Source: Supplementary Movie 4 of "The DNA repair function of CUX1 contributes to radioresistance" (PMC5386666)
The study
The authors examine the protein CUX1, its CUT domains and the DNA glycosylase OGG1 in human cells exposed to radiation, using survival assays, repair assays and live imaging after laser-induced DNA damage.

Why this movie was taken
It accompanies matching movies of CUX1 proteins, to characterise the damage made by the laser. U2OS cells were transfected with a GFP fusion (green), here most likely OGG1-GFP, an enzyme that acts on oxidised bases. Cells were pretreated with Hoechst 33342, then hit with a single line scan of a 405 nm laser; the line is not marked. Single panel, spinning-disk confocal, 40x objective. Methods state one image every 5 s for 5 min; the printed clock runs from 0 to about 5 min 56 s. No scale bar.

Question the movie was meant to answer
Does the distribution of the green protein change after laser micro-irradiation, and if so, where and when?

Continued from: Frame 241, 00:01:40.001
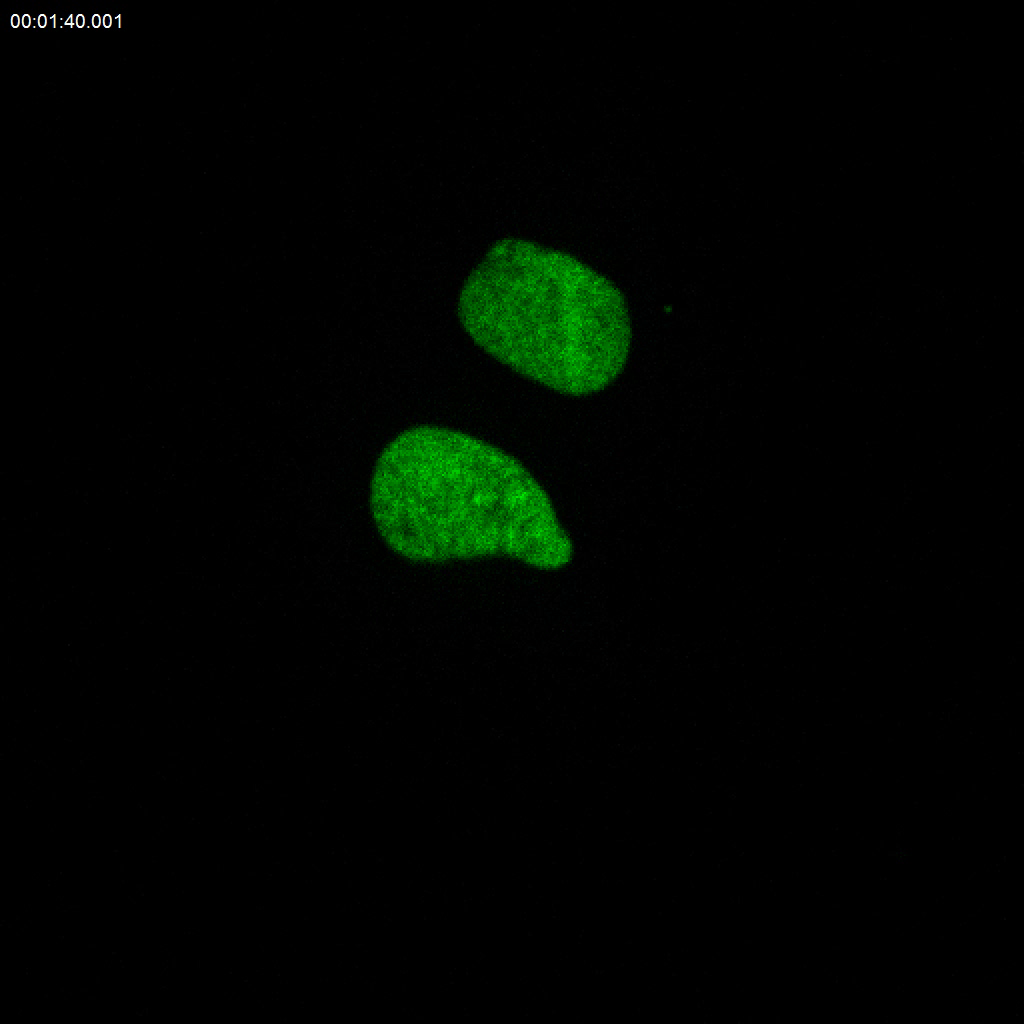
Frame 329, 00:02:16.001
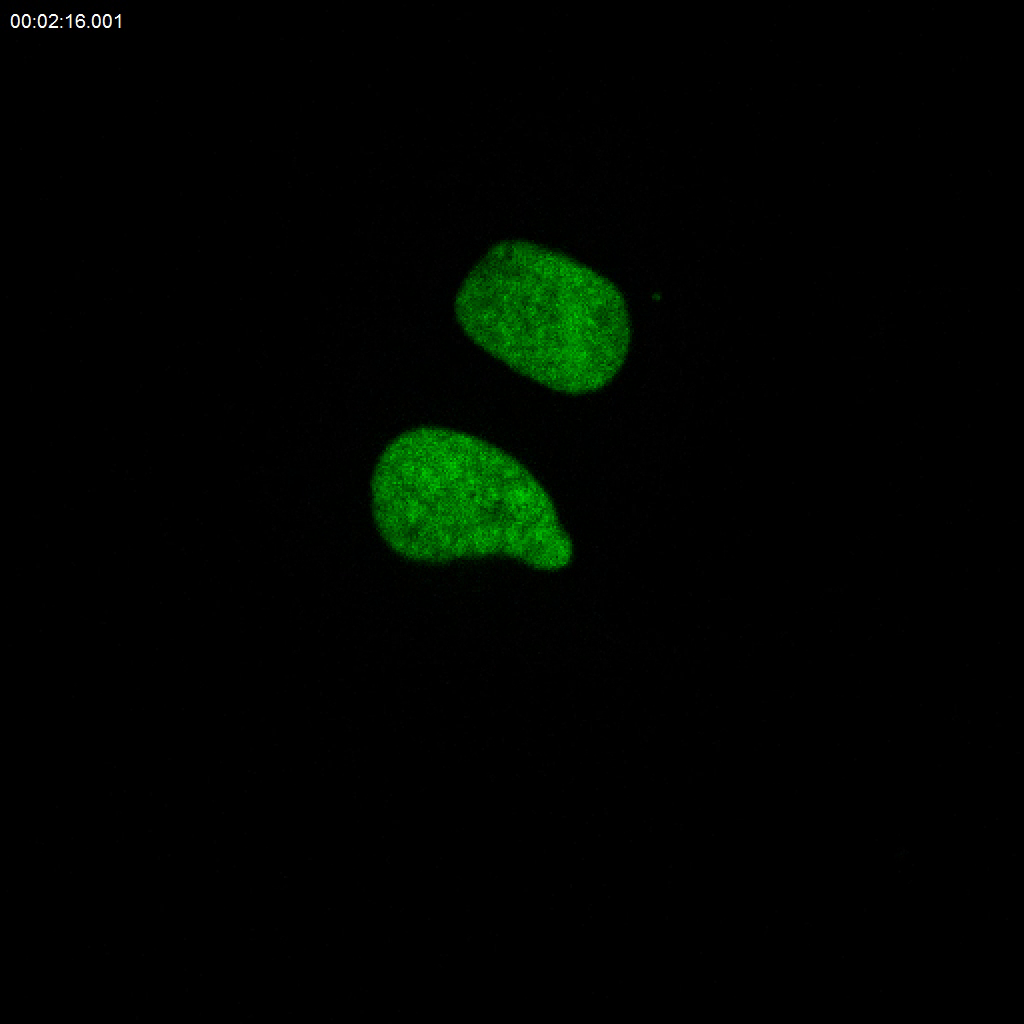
The damaged chromatin in the rounder nucleus is slowly losing the fusion protein, two minutes after the stripe formed. The band keeps its place, but its excess over the flanks falls from about 33% at 100 s to 25% at 136 s, where its upper half looks broken. Single frames vary by a few per cent, yet the downward trend from the 45% peak now stands clear of that. The band also remains about twice its first width, so both spreading and net release are probably involved. If this is OGG1, the band would be reporting fewer available binding sites rather than completed repair.

The teardrop nucleus keeps at most a faint, diffuse excess along its former track, 6 to 10% above the flanks. Of the two brighter patches near its tapering end, the outer one persists while the inner one fades by about 112 s, perhaps as chromatin shifts slightly through the optical section.

A small fluorescent particle in the cytoplasm beside the rounder nucleus, nearly stationary since the start, steps abruptly toward the nucleus between 120 and 124 s and then creeps closer. It is probably a vesicle or lysosome, autofluorescent or carrying some GFP; nothing links it to the damage.

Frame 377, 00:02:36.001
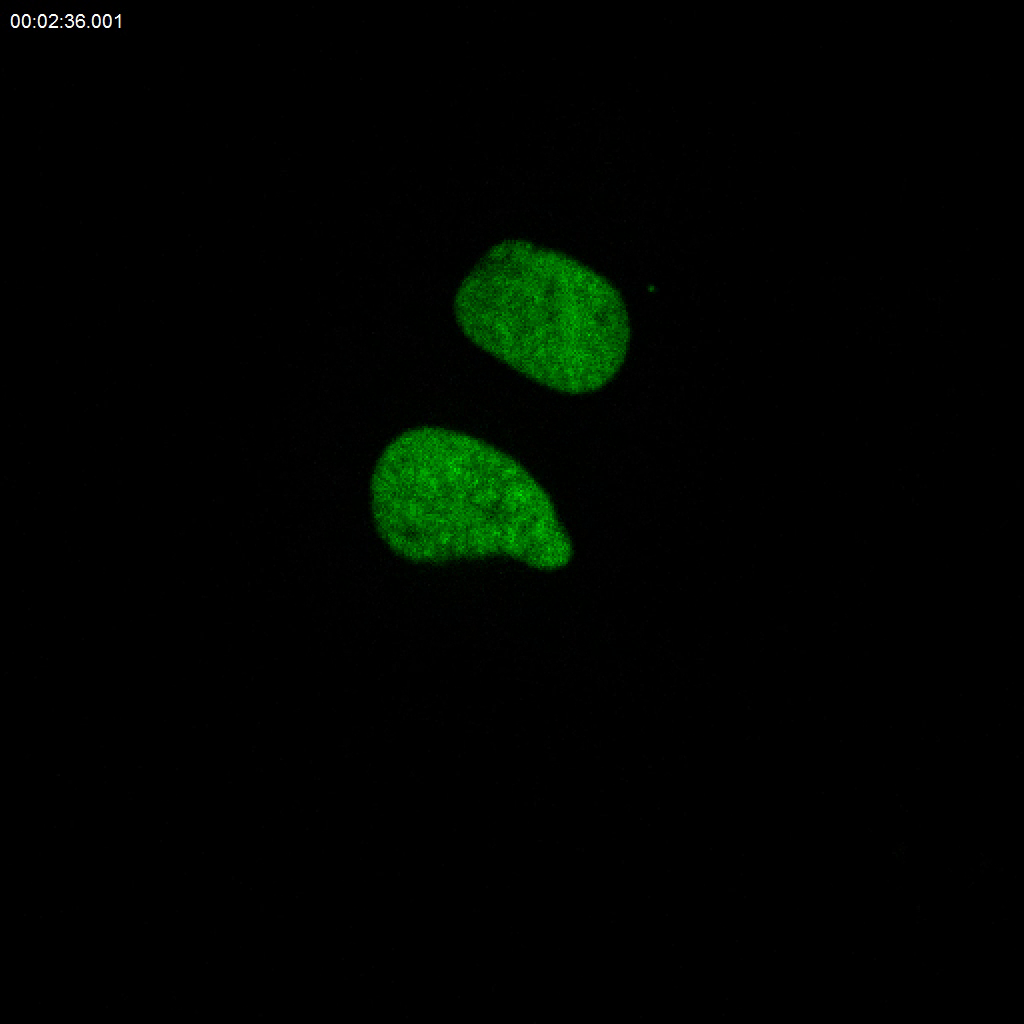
The damaged chromatin in the rounder nucleus still holds the fusion protein nearly two and a half minutes after the stripe formed, at roughly half its peak excess. The band stays soft and in place, 21 to 25% above the flanks from 140 to 156 s, and is easier to follow again at 156 s, running through the upper half that looked broken at 136 s. That visual recovery is frame-to-frame variation: the excess does not regain the level near 30% seen around 130 s. Release has therefore outpaced capture since about 50 s, but slowly. If this is OGG1, binding sites remain available, whether uncut oxidised bases or abasic products.

Darker pockets beside the band, probably nucleoli or compact chromatin that hold less protein, add to its visibility, so contrast by eye is not a pure measure of binding at lesions.

The teardrop nucleus's track is now no stronger than its ordinary mottling, and the brighter patch near its tapering end is weaker at 156 s, within its usual variation.

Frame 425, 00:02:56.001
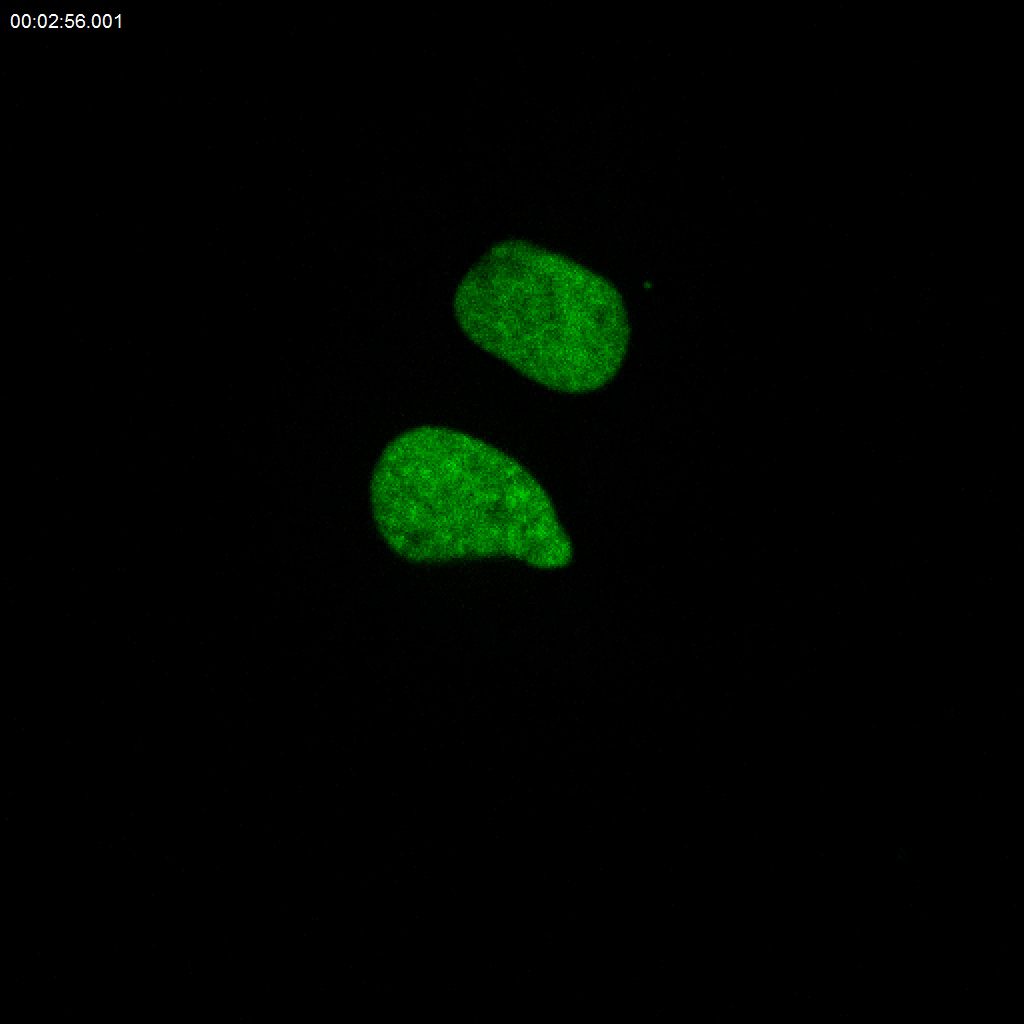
The damaged chromatin in the rounder nucleus still holds some of the fusion protein, about 165 s after the stripe formed, as its slow loss continues. The band keeps its place from 156 to 176 s while its excess over the flanks eases from about 24% to 21%, in a zone more than twice as wide as the first stripe. It is now so soft that it merges by eye with the nucleoplasm of the smaller part of the nucleus and stands out mainly against the dimmer, larger part. Local protein density, set by chromatin or nuclear thickness, probably contributes to this one-sided look, so the band's outer limit no longer marks where binding ends. If this is OGG1, some binding sites evidently persist, but their number cannot be judged.

The teardrop nucleus has no track left to separate from its mottling. The bright patch near its tapering end is distinct again by 172 s, so its weakening at 156 s was not a lasting loss of protein there.

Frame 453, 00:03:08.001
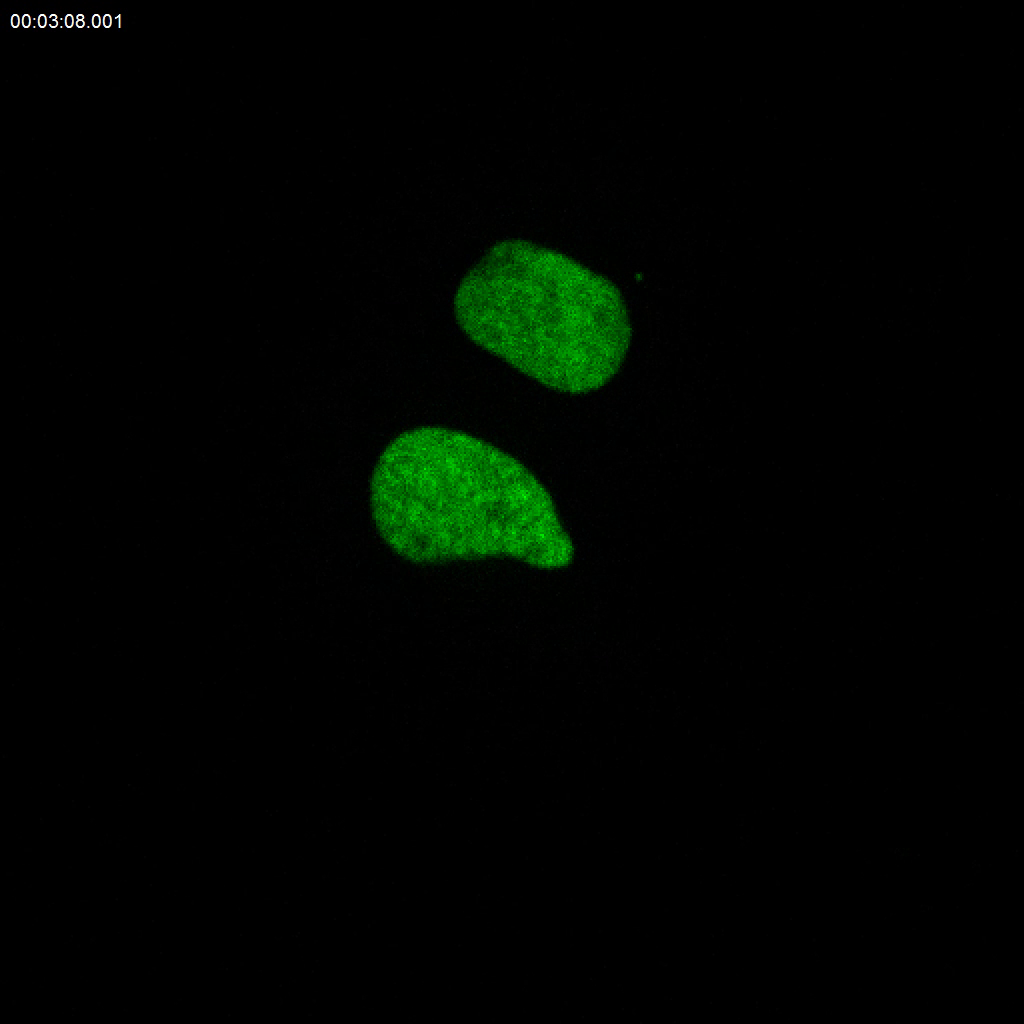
The damaged chromatin in the rounder nucleus still retains some fusion protein about three minutes after the stripe formed. The soft band stays in place at about 20% above the flanks, less than half its peak, and can be followed through 184 s before looking patchier at 188 s, which one frame cannot separate from noise or a slight focus change. The loss over these 12 s is too small to resolve on its own, but it continues the slow fall of the preceding two minutes. If this is OGG1, persistent lesions or abasic products could still hold it; completed repair cannot be inferred.

The teardrop nucleus keeps the same mottling, including the bright patch near its tapering end, and no track.

The small cytoplasmic particle outside the rounder nucleus moves steadily closer across the four frames, continuing the approach that began with its step at about 124 s. A vesicle or lysosome carried through the cytoplasm is the likeliest reading.

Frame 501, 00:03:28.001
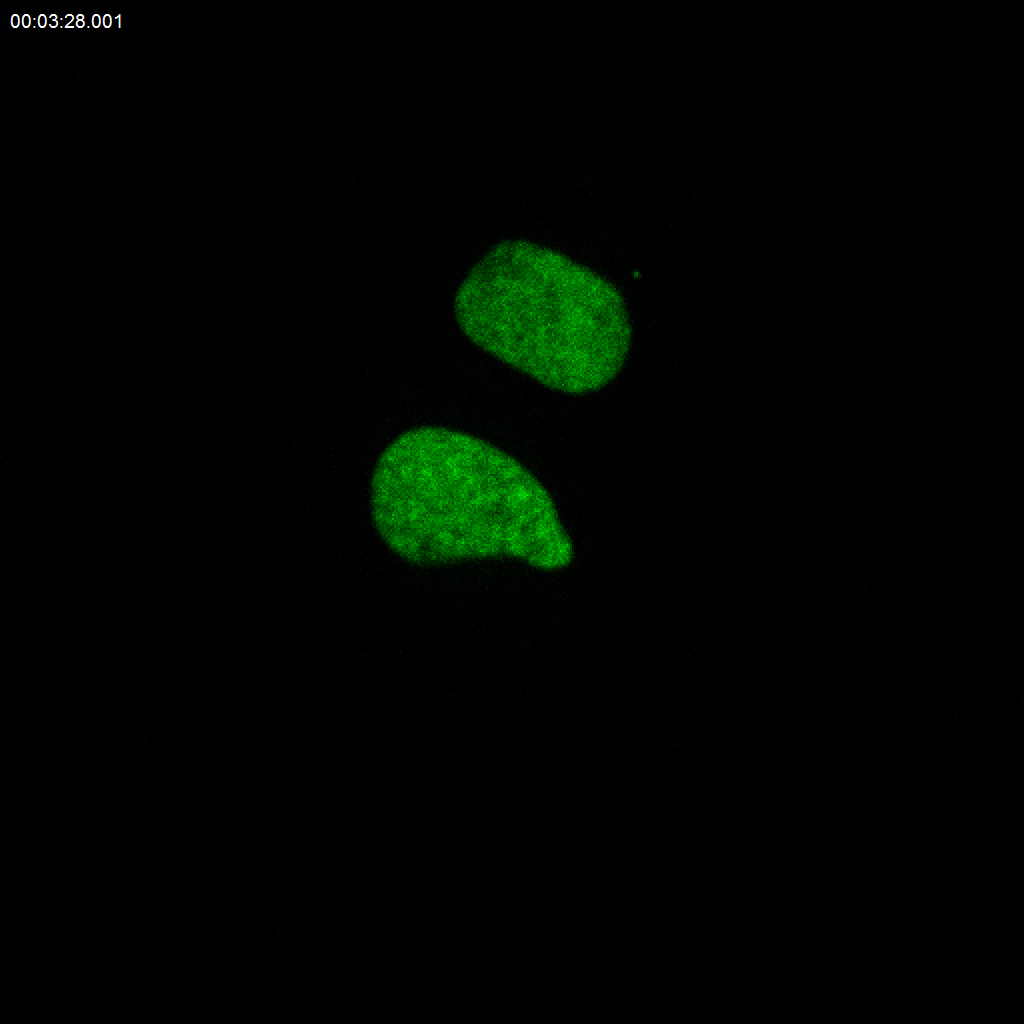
The rounder nucleus still keeps a slight excess of the fusion protein along its damaged chromatin, about 200 s after the stripe formed, with no clear net release over these 20 s. The excess stays between 17 and 19% above the flanks. The band is easier to follow at 192 and 196 s, so its patchiness at 188 s was not lasting loss. By 208 s it is again a soft shoulder, brighter than the larger part of the nucleus but barely distinct from the smaller part. Uneven chromatin or nuclear thickness may now supply part of the contrast. If this is OGG1, the band can no longer tell us how many lesions it occupies.

Both nuclei dim together by about 5%. Similar shared dips have recovered before, most recently from 156 to 188 s, so this is more likely a swing in focus or illumination than bleaching or protein loss. The teardrop nucleus keeps its mottling and bright patch, without a track.

The cytoplasmic particle shifts slightly toward the rounder nucleus, then nearly stalls, as expected for intermittent transport or brief tethering.

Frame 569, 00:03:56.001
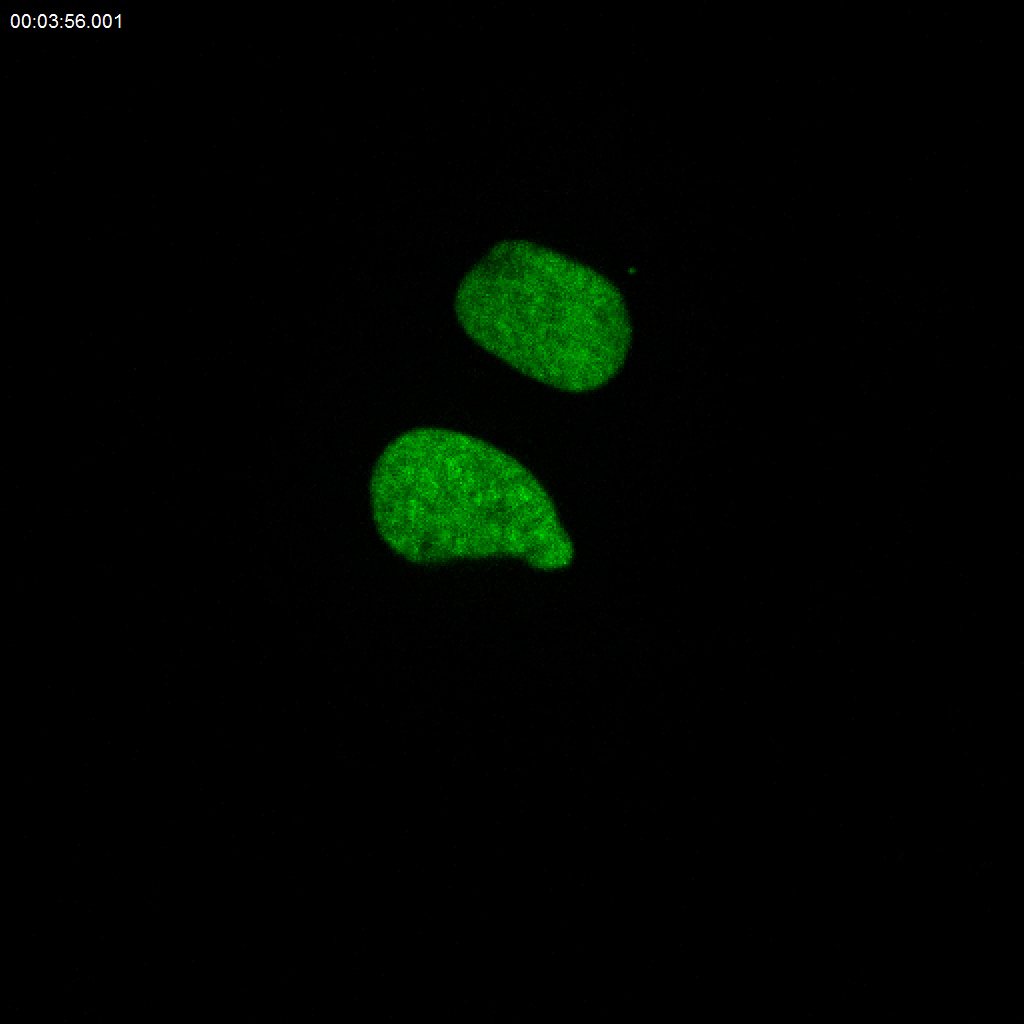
The rounder nucleus has lost more of the fusion protein from its damaged chromatin, and what remains is close to the detection limit. The band's excess falls from about 19% at 212 s to 13 or 14% at 236 s, less than a third of its peak, and by eye it blends into the brighter, smaller part of the nucleus. Changes in the mottling alone now produce differences of this size elsewhere, so uneven chromatin or nuclear thickness could supply much of what is left.

Slow net release, with some spreading of the damaged chromatin, best explains the decline since about 50 s. If this is OGG1, fewer accessible lesions or displacement from abasic sites could explain release, but the fading does not demonstrate repair.

The teardrop nucleus keeps its coarse mottling, and its former track has no measurable excess left. A stable Hoechst photoproduct would have stayed as a thin line, so little of that track can have been photoproduct, unless the imaging light bleached it. The bright patch varies without lasting change. The cytoplasmic particle edges slightly closer to the rounder nucleus.

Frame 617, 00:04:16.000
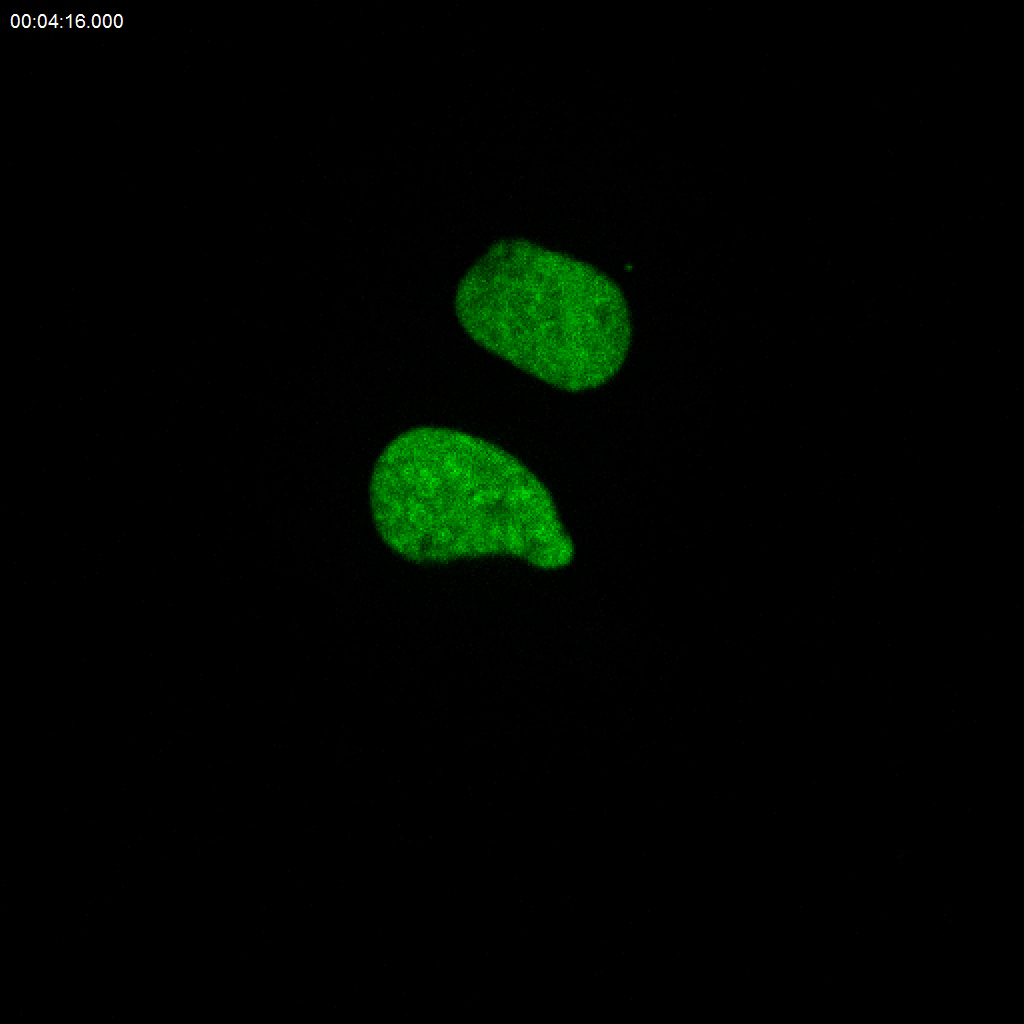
The rounder nucleus still keeps a faint residue of the fusion protein along its damaged chromatin, about 245 s after the stripe formed. The soft band that had blended into the smaller part of the nucleus at 236 s can be made out again at 252 and 256 s, in the original place. The band remains far weaker than at 36 s, about 14% against 45% above the flanks. This small regain is within frame-to-frame variation, so it is not renewed recruitment, and a darker pocket in the smaller part, possibly a nucleolus, adds to the contrast. Slow release with some binding sites left still fits best. If this is OGG1, those could be lesions or abasic products, but Hoechst photoproduct is not excluded.

The teardrop nucleus shows no track. Its dark pocket toward the tapering end, present since early in the recording, is easy to see again as both nuclei brighten slightly, as expected for a nucleolus or compact chromatin coming into better focus. The cytoplasmic particle makes only small moves.

